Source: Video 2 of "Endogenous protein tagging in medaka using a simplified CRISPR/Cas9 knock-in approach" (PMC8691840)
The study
The authors insert fluorescent protein sequences into medaka (Oryzias latipes) genes at their own genomic loci, using Cas9, a guide RNA and PCR-made repair donors with short homology arms, and then make a first description of the resulting fish lines by live imaging.

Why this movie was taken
It is part of the first description of the eGFP-rab11a line, in which eGFP is fused to the N-terminus of Rab11a, a small GTPase known as a marker of intracellular trafficking organelles. It shows the caudal fin region of an anaesthetised, agarose-mounted stage 39–40 embryo, with no experimental treatment stated. Single panel, greyscale: the signal is eGFP-Rab11a, imaged on a laser-scanning confocal. The magenta arrowhead marks a neuromast (a lateral line sensory organ) and the yellow arrowhead the peripheral lateral line nerve; epithelial cells are also in the field. The printed clock runs from 00:00:00 to 00:01:40, read here as h:min:s, about 10 s between distinct frames. Scale bar 10 µm.

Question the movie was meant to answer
Where is tagged Rab11a found in the living tissue, and how does its signal behave over time?

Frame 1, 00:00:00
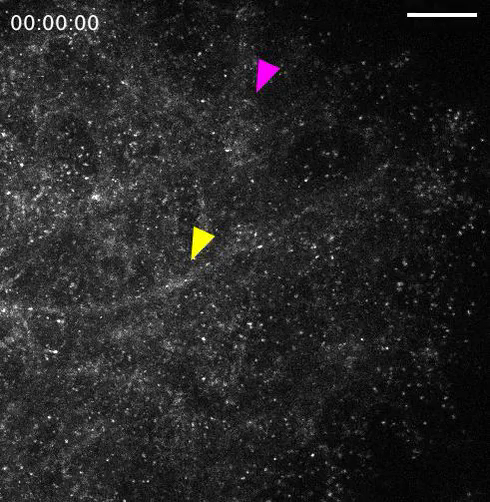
The skin of this fin is sorting and recycling membrane, and eGFP-Rab11a marks the compartments doing it. Rab11a is a small GTPase held on membranes by lipids at its C-terminus, which the N-terminal tag leaves free. In other cells, GTP-bound Rab11a on recycling endosomes and trans-Golgi-derived carriers recruits effectors, including myosin V and dynein adaptors, that return internalised receptors and adhesion proteins to the surface; GDP-bound Rab11a is extracted into the cytosol. Because the tag sits in the gene's own locus, its level should approximate normal expression.

Already the protein is widespread but mostly punctate. Epithelial cells across the fin hold many separate spots, roughly half a micrometre or smaller, so near the resolution limit and probably single endosomes or small clusters, over a dim haze that may combine cytosolic Rab11a with unresolved vesicles. Some rounded, spot-poor areas are probably nuclei. The lateral line nerve stands out as a faint continuous strand with a few brighter spots, consistent with Rab11a carriers in axons, although Schwann cells could contribute. Near the neuromast the signal is more diffuse, without clear hair-cell outlines.

One frame cannot show motion; the following 100 seconds test which compartments move, and whether nerve and epithelium differ.

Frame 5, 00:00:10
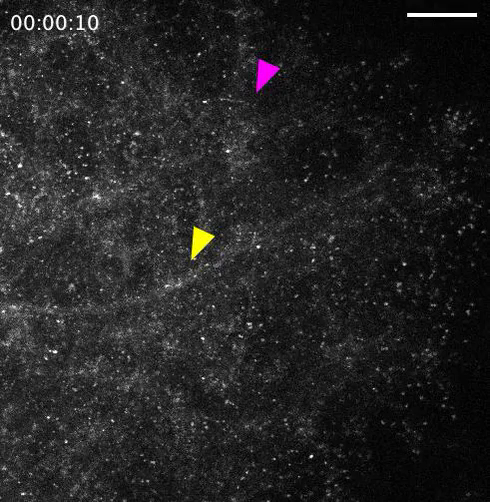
Most of the epithelium's clear Rab11a compartments barely move in 10 s, while a minority move, leave the focal plane or change enough to lose their identity. Between eight and nine in ten of the clear spots reappear within about 0.4 µm, and the most distal cells keep the most. A bright pair on the side of the nerve away from the neuromast is among those that stay, so the tissue itself is steady, and changes among the fainter spots may be vesicle turnover, though noise and focus contribute. The stable ones may be endosomes tethered to actin or paused on microtubules; motor-driven carriers at around 1 µm/s, as in other cells, would travel too far in 10 s to be matched.

Beside the neuromast, a thin, beaded streak now spans about 4 µm and reaches towards a bright neighbouring spot. Only about 2 µm of it, at the end away from that spot, was visible at the start. It could be a tubule extending from a recycling endosome, several carriers in a row, or part of a cell border.

The nerve keeps its course, and most of its distinct beads around the brightest patch and just beyond it hold their places, so no axonal transport is seen yet.

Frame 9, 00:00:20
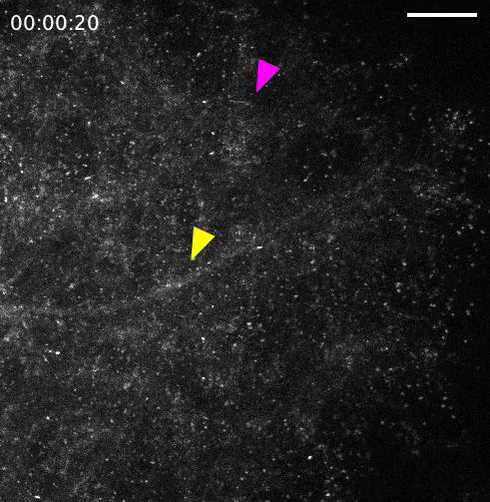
Rab11a compartments keep sorting into a large long-lived set and a smaller short-lived one, in every part of the epithelium in view. About nine in ten clear spots in the distal cells, and eight in ten in the proximal cells, hold position for a second interval, so most are probably tethered or confined on this timescale. The slightly greater loss proximally is hard to interpret, because spots are denser there and more lie over haze. A few proximal compartments look elongated, among them a rod a little under 1 µm long, which fits tubulating endosomes, paired endosomes or carriers moving during the scan.

Beside the neuromast, the thin Rab11a streak shortens from about 4 to about 3 µm. The end nearer the bright neighbouring spot withdraws by well over 1 µm while the far end and the spot itself hardly move. A tubule retracting towards its far end fits this better than a whole structure sliding along a track or a fast vesicle blurred by scanning.

The nerve's brightest patch and the bead beyond it remain in place, so some axonal or Schwann-cell Rab11a compartments are stationary and transport is unproven.

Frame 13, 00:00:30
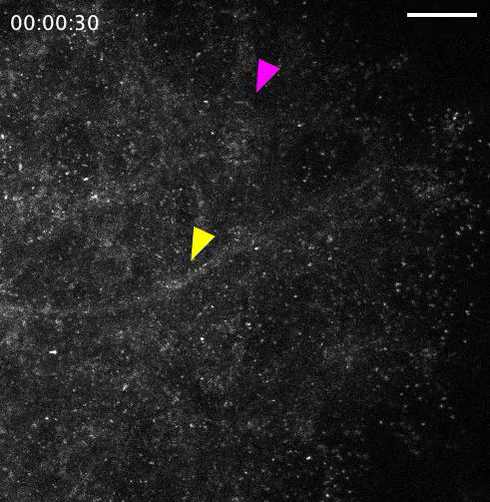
Most of the brightest Rab11a endosomes stay put for a third interval while fainter ones around them keep changing, which again points to a tethered or confined pool beside a mobile one. This holds in the proximal and the distal epithelium alike.

The clearest change is in the epithelium on the side of the nerve away from the neuromast, near its proximal end. Two neighbouring spots about 1 µm apart are replaced by one elongated, tapered structure close to the brighter one's position, and a third, dimmer spot beside them disappears. The new structure carries roughly the summed signal of the two, allowing for bleaching, which favours docking or fusion over the loss of one. Recycling endosomes fuse and tubulate in other cells, but two compartments lying closer than the resolution limit would look the same.

Beside the neuromast, the streak is fainter and has shortened again, to a little over 2 µm, with its far end still fixed, as a retracting tubule would. The nerve keeps its brightest patch, and its distal bead shifts by well under half a micrometre, so directed axonal transport remains unshown.

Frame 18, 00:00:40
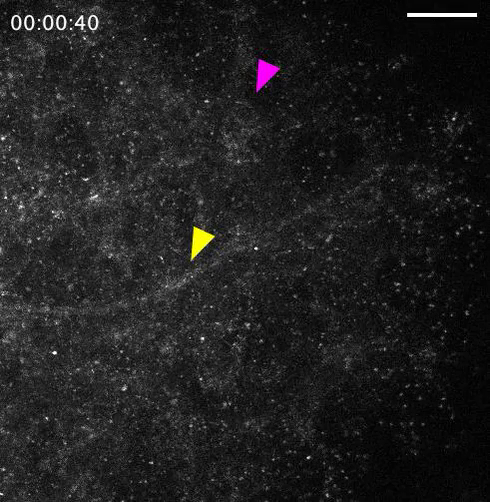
Several Rab11a compartments change shape without leaving their places, so tethered endosomes appear to remodel. On the side of the nerve away from the neuromast, the elongated structure that replaced two neighbouring spots is now one compact spot, the brightest in that part of the epithelium, and the second spot has not returned. This fits merged endosomes rounding up, or a tubule retracting, but one compartment leaving focus still cannot be excluded.

In the proximal epithelium, one stable spot is again a short rod, a little under 1 µm long, as it was 20 s ago, and another is a small crescent. In other cells, recycling endosomes extend tubules that package returning cargo; small clusters rearranging below the resolution limit could look similar.

Beside the neuromast, the Rab11a streak is still there but is fainter and under 2 µm long, and its bright neighbouring spot has not moved. Its steady shortening towards one fixed end over 30 s supports a retracting tubule, though a cell border slipping out of focus could look alike. The nerve is smoother and traceable a little farther distally, perhaps from a slight focus change; its distal bead stays put, giving no evidence of directed transport.

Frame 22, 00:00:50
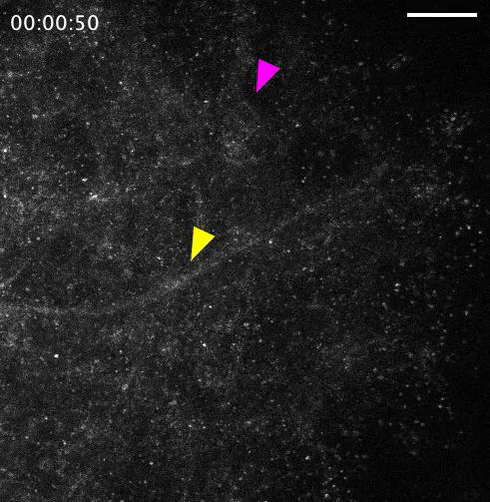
A Rab11a carrier may have made the first directed move along the nerve. The bead beyond the nerve's brightest patch, which held one position for 40 s, is gone, and one of similar brightness sits about 2.3 µm farther distally, displaced parallel to the nerve. If it is the same compartment, it averaged at least 0.2 µm/s. That is within the 0.1 to 0.7 µm/s, with frequent pauses, measured in mouse hippocampal axons for BACE1, a cargo that travels in Rab11-positive endosomes (PMC4031619). It lies about 1 µm off the nerve's midline, so it could belong to a Schwann or overlying cell, or be a different vesicle entering focus.

On the far side of the nerve from the neuromast, one bright endosome shifts about 1 µm while a neighbour stays put, so this is local movement rather than tissue drift. The compact spot nearer the nerve's proximal end stays single and moves by about half a micrometre.

In the proximal epithelium, the rod and crescent persist but a nearby cluster fades. The curved strand at the proximal margin and the short strand running from the nerve towards the neuromast have been present since the start, so they are lasting structures, perhaps cell edges or fine nerve branches.

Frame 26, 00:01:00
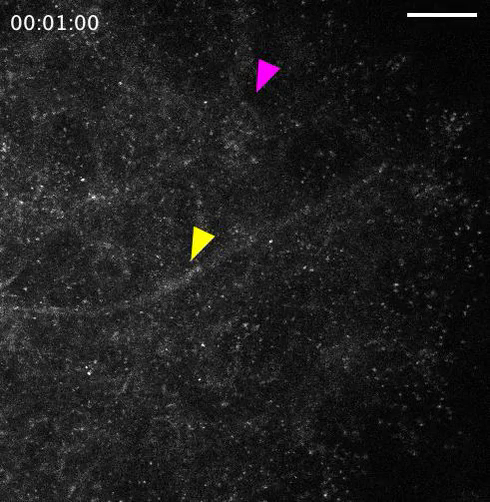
The compact Rab11a endosome near the nerve's proximal end has probably made a long run. Its position, held for 50 s, is now empty, and a spot of similar brightness, again the brightest in that part of the epithelium, lies about 5.4 µm away, more distally and farther from the nerve. If it is the same endosome, it averaged roughly 0.5 µm/s, within the range of motor-driven carriers in other cells. The match in brightness and the absence of another such spot favour one moving compartment, although a substitution through focus is possible in a single 10 s step. It has arrived among dimmer endosomes: spots were already present there 10 s earlier, so the tight group need not be fragments of the traveller. Its nearest bright neighbour, about 0.9 µm away, could be one of those residents displaced, a newcomer or a piece shed on arrival.

The nerve's distal bead holds its new position, so any transport was one step and then a pause. Just distal to the nerve's brightest patch, a separate bright spot now stands out at the marked stretch, making the patch seem longer.

In the proximal epithelium, the rod shortens towards a compact spot, as a retracting tubule would.

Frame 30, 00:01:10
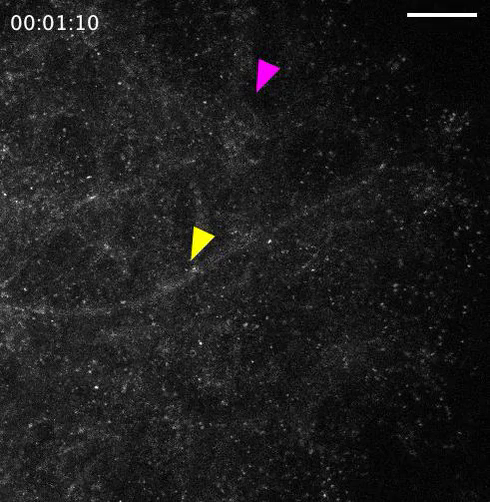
The brightest Rab11a endosome moves on from the group it had joined, leaving dimmer ones behind. It now lies about 2.3 µm away, farther from the nerve and slightly more distal, at nearly the same brightness after allowing for bleaching. Two dimmer endosomes stay where the group was, in places where spots could already be seen before the bright one arrived. If it is the same endosome, it averaged about 0.2 µm/s, slower than over the previous interval, or it paused for part of the time. Independent movement argues against tissue drift and favours a carrier passing, and perhaps briefly docking with, resident endosomes. In HeLa cells, Rab11 vesicles make such short kiss-and-run contacts with sorting endosomes (PMC9359993), but contact is not resolved here.

In the proximal epithelium, the bright end of the rod shifts about 1 µm while a dimmer spot remains at the old position. Another bright spot, stationary from the start, now looks stretched obliquely along a faint line, which could be a tubule or compartments aligned along a cell edge.

In the nerve, a bead about 8 µm proximal to the brightest patch has brightened without travelling. The distal bead again holds position, so one possible step followed by a pause still does not establish axonal transport.

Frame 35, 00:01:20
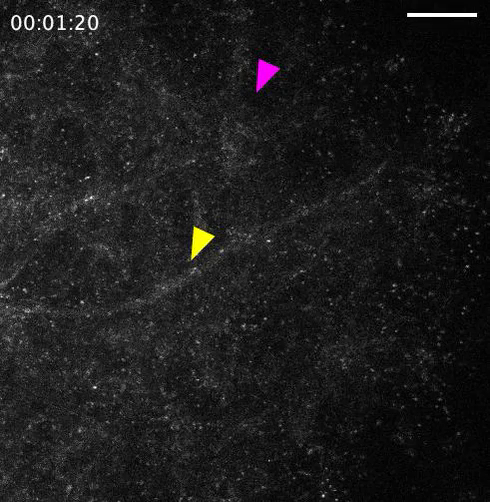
The bright Rab11a endosome that left the tight group has stopped. It stays within about 0.2 µm of its last position and remains the brightest spot in that part of the epithelium, while the resident endosomes nearer the nerve dim. After a long stay, a run and a shorter step, this pause fits a carrier that alternates between being anchored and being hauled by motors, assuming it is one compartment throughout.

Beside the neuromast, the bright spot that held its place for 70 s, next to where the streak had been, is gone, with no bright match nearby. A long-lived endosome can therefore be lost within 10 s, by moving away, fusing, or leaving the focal plane.

In the proximal epithelium, the compartment stretched along the oblique line now resolves into two spots about 0.8 µm apart, while the bright rod-like neighbour stays put. A dim spot already lay close to the second one's position, so two adjacent endosomes are at least as likely as one pinching in two.

The nerve keeps its brightest patch, and a small bead now lies on it about 5 µm farther distally, where none was distinct before. A carrier could have covered that distance at about 0.5 µm/s, but no intermediate position was seen, so axonal transport remains unproven.

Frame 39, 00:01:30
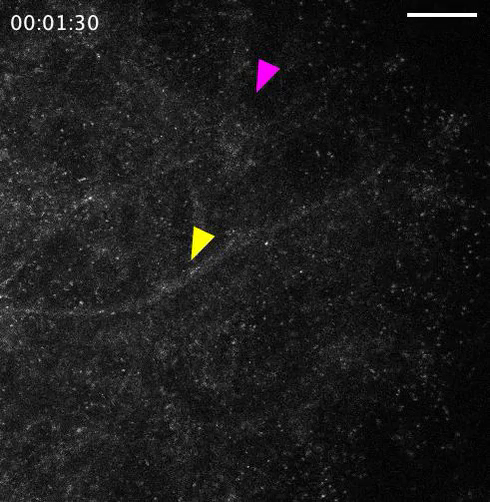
The epithelium loses its most mobile bright Rab11a endosome from view. After pausing for about 10 s well away from the nerve, it vanishes, leaving only a weak spot near its last position and no match of similar brightness nearby. It may have moved out of the focal plane, run farther than can be matched in 10 s, or fused and spread its Rab11a over a larger membrane; bleaching is too gradual to explain the loss.

In the proximal epithelium, the two spots about 0.8 µm apart both stay within a few tenths of a micrometre, though the more proximal one dims. They behave as two tethered endosomes side by side, which weakens fission as the explanation. The bright end of the nearby rod moves back about half a micrometre towards its former place, so this compartment shuttles locally or changes shape rather than travelling.

The nerve shows several beads along its proximal strand, two of them about 2 µm apart. They could be carriers or endosomes in axons or Schwann cells, but their appearance alone is not evidence of transport. The small bead distal to the persistent patch is no longer distinct, so a 5 µm run over the previous interval gains no support. The older distal bead shifts by less than half a micrometre, as a tethered or paused compartment would.

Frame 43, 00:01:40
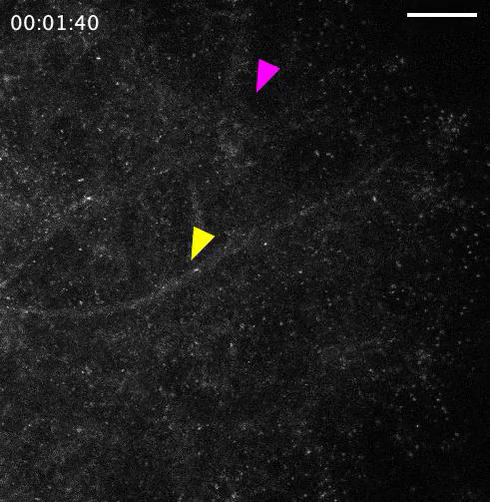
Rab11a compartments in the nerve keep remodelling locally, without a clear run along it. At the marked stretch, an elongated, beaded signal about 2 to 3 µm long is replaced by one compact bright spot near its distal end. Tubulated endosomes may have condensed there, or one compartment brightened as the others left focus. Proximally, the two beads about 2 µm apart are no longer distinct on the still-visible strand, and no convincing match lies farther along. The older distal bead again hardly moves.

In the proximal epithelium, a bright endosome on the oblique strand and a short rod beside it stay within about half a micrometre, as tethered compartments would. A bright spot also appears just below the distal nerve, from an unknown source.

Over 100 s, Rab11a marks widespread epithelial puncta and a nerve-associated strand, with long-lived compartments among others that change or vanish. Sampling at 10 s in one plane leaves fusion, fission and axonal transport unproven.

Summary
Rab11a, a small GTPase that in other cells sorts internalised membrane and returns it to the surface, sits here on small compartments throughout the fin epithelium and on a fainter strand along the lateral line nerve. From 00:00:00 most epithelial signal is separate puncta, about 0.4 µm wide, over a dim haze. Over most 10 s steps roughly eight to nine in ten clear puncta hold position, probably tethered or confined, while the rest change or vanish. Beside the neuromast, a streak about 4 µm long at 00:00:10 shortens towards one end until 00:00:40. On the side of the nerve away from the neuromast, two neighbouring puncta become one by 00:00:40. A spot of similar brightness lies about 5.4 µm away at 00:01:00, 2.3 µm farther on at 00:01:10, stays there at 00:01:20 and is gone by 00:01:30; it is probably one moving endosome. A bead at the nerve's edge appears to step about 2.3 µm distally by 00:00:50, then stays nearly in place. Signal falls steadily by about a third over the movie, mainly as bleaching would cause, so the dimming of puncta is not by itself a loss of Rab11a. The whole tissue drifts proximally by about 1 µm in 100 s, only about 0.1 µm per step.

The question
The movie answers the question partly. Location is clear for the epithelium: eGFP-Rab11a is widespread and mainly punctate (00:00:00, 00:00:30), as expected for trafficking organelles. It is also associated with the nerve (00:00:50, 00:01:20 and 00:01:40), but axons and Schwann cells cannot be separated. The neuromast is only diffuse here; the same line's z-stack (Video 4) shows strong signal in its centre, so this plane probably misses its brightest part, and hair cells and support cells are not told apart. Over time, the signal is dynamic, with many persistent puncta among others that move, change shape or disappear (compare 00:00:50, 00:01:00 and 00:01:30). Puncta of trunk skin cells in the same line (Video 3) persist similarly over 10 s steps. Sampling every 10 s in one plane gives only average speeds, and does not establish fusion, fission or axonal transport; no second organelle marker confirms compartment identity.

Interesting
First, long-lived puncta coexist with mobile ones, and the brightest endosome on the far side of the nerve seems to switch between the two: about 50 s in place, some 8 µm in 20 s past dimmer residents, then a pause. I am fairly sure of the differing persistence, moderately sure this is one endosome, and unsure of the cause. Sub-second volumetric imaging, and actin or microtubule disruption, would test it.

Second, the nerve bead's step by 00:00:50 runs parallel to the nerve, opposite to the tissue drift, and is followed by about 50 s almost in place. It could be intermittent axonal transport; recycling-endosome cargo in mouse axons also moves in bursts with pauses (PMC4031619). A different vesicle entering focus is equally possible, so confidence is low. Fast imaging with a membrane marker expressed in single neurons, then kymographs, would decide.

Third, Rab11a marks a curved strand at the proximal margin and a short strand between nerve and neuromast, both present from the start, and perhaps a fainter oblique line through the proximal epithelium. In zebrafish, single fibres leave the lateral line nerve to enter each neuromast (PMC12848573), so the short strand could be such a branch; cell borders are the alternative. I am moderately sure of the first two strands and unsure of the oblique one. Co-imaging axonal, Schwann-cell and epithelial membrane markers, and severing the nerve, would distinguish these.

